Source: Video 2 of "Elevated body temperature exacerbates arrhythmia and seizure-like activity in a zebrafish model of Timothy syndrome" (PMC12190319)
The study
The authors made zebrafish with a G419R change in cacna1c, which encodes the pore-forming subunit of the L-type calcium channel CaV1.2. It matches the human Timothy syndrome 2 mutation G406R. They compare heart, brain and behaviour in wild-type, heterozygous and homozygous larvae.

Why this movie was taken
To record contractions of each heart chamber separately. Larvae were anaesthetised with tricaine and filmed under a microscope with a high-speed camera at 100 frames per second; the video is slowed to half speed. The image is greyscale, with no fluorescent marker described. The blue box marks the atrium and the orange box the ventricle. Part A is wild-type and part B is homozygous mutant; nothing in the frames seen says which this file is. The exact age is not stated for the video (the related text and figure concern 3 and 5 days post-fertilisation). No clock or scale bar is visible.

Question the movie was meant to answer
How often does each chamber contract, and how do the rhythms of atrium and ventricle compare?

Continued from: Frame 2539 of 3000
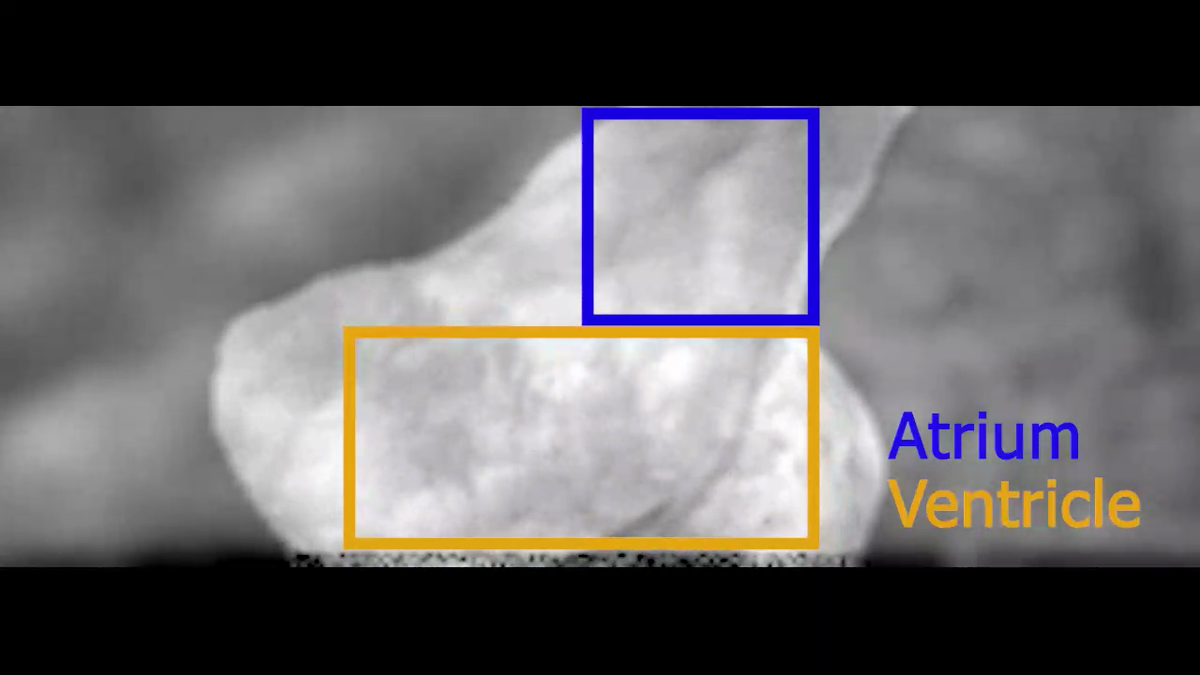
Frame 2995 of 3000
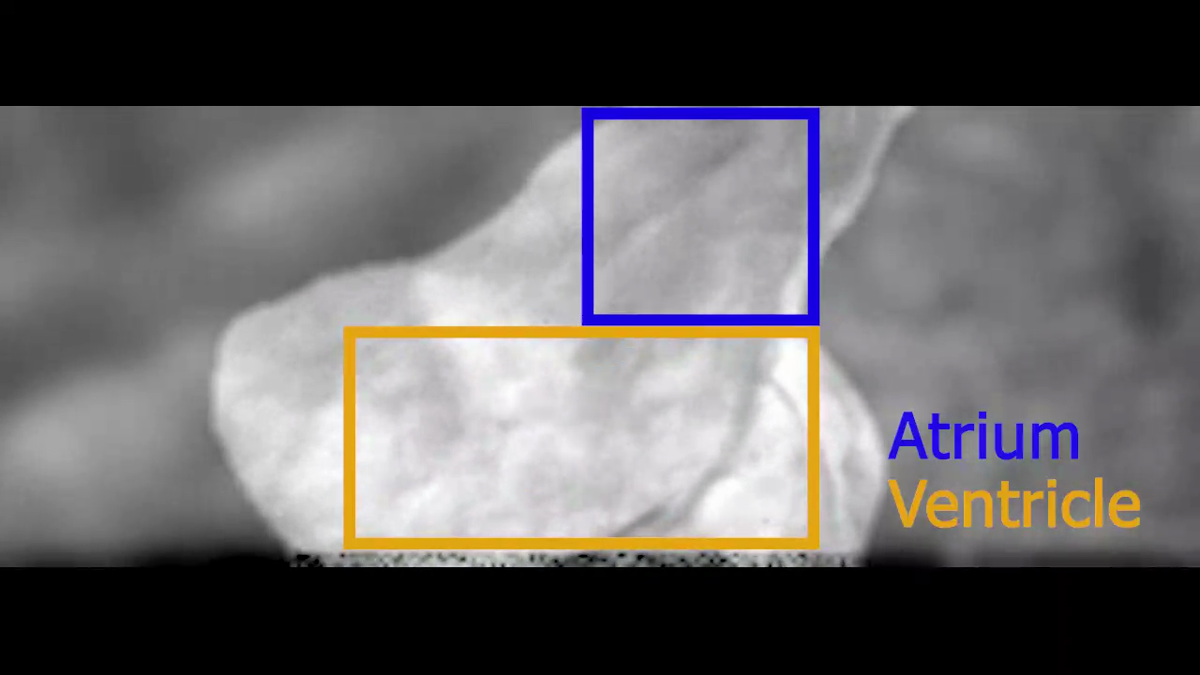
The heart still pairs one atrial emptying with one ventricular emptying at the end of the recording. The full, dark atrium pales within about 100 ms as the ventricle's interior turns grey. The atrium then darkens again from its far end while the ventricle remains full. Some 40-80 ms later the ventricle clears into pale folds, consistent with a preserved atrioventricular delay. The cycle now averages 0.355 s, near 169 beats per minute if each frame is one camera frame. The heart has slowed by about 2% since the start, in both chambers together, while the ventricle's pale phase is unchanged.

By the end, grey reappears beside the canal while most of the ventricle is pale and the atrium is just beginning to lighten. This fits blood gathering at the canal at the start of the next atrial stroke, but filled atrial end or canal drawn into view by ventricular shortening would look alike.

All 85 atrial emptyings seen over about 30 s were followed by one ventricular emptying, so this heart shows neither sustained block nor dropped beats. The movie does not label its genotype, and a mutant heart could in principle also conduct 1:1.

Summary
The atrium fills from the veins and pushes blood across the canal, then the ventricle ejects it. In a normal heart, calcium entering through CaV1.2 triggers each contraction, while slow canal conduction delays the ventricle. I read the chambers from absorbing blood, although myocardial folding also changes their shade.

The two chambers alternate from the first beat to the last. The atrium pales over about 50-70 ms while the ventricle darkens and fills. The atrium then starts to refill, and about 50 ms later the ventricle clears into pale folds and stays pale for nearly 200 ms. Atrial emptying leads ventricular emptying by about 150 ms, with little variation between beats.

If each frame is one camera frame, the recording spans about 30 s and holds 85 atrial emptyings. Each was followed by one ventricular emptying. The rate fell by about 2%, in both chambers together, and the ventricle's pale phase did not lengthen.

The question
The movie answers it for this larva. Both chambers contract about 172 times per minute (period 0.35 s), drifting from about 173 to 169-170. The ventricle follows the atrium one-to-one after a steady delay, with no dropped beat and no long pause. All rates assume one camera frame per movie frame, under tricaine.

The movie does not label the genotype. In the companion part of the same video, the atrium beats in pairs and the ventricle fills and empties once per two atrial beats, every 0.88 s, a 2:1 pattern like the block seen in Timothy syndrome. This part is therefore probably the wild-type larva, but that is inferred from the contrast. One larva of each kind cannot show how often G419R causes block.

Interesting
1. The atrium empties and refills from its far, venous end first. The far and middle parts pale about 30 ms before the canal end, and the canal end also darkens last. Contraction and relaxation may follow the direction of excitation, or venous inflow may simply arrive there. The order is fairly certain, its cause is not. Calcium or voltage imaging alongside tracked blood cells would separate them.

2. Grey appears beside the canal about 50 ms before the ventricular body darkens, when the canal end of the atrium is darkest, as at frame 2996. Blood gathering at the canal as the atrium contracts fits best; atrial tissue drawn into view by ventricular shortening is also possible, and backflow is not excluded. Confidence is moderate on timing and low on cause. Labelled red cells and endocardium, imaged at high speed, would show flow and valve position.

3. The beat slows by about 2% while the ventricle's pale phase keeps its length, so the lost time falls in the filling part of the cycle. Deepening anaesthesia or a small temperature change could slow the pacemaker. The slowing is small, comes from one larva, and its cause is unknown. Recording at controlled temperature and different tricaine doses would test it. The atrium also looks darker late in the movie, but tissue outside the heart darkens by more than half as much, so this is mostly not blood.

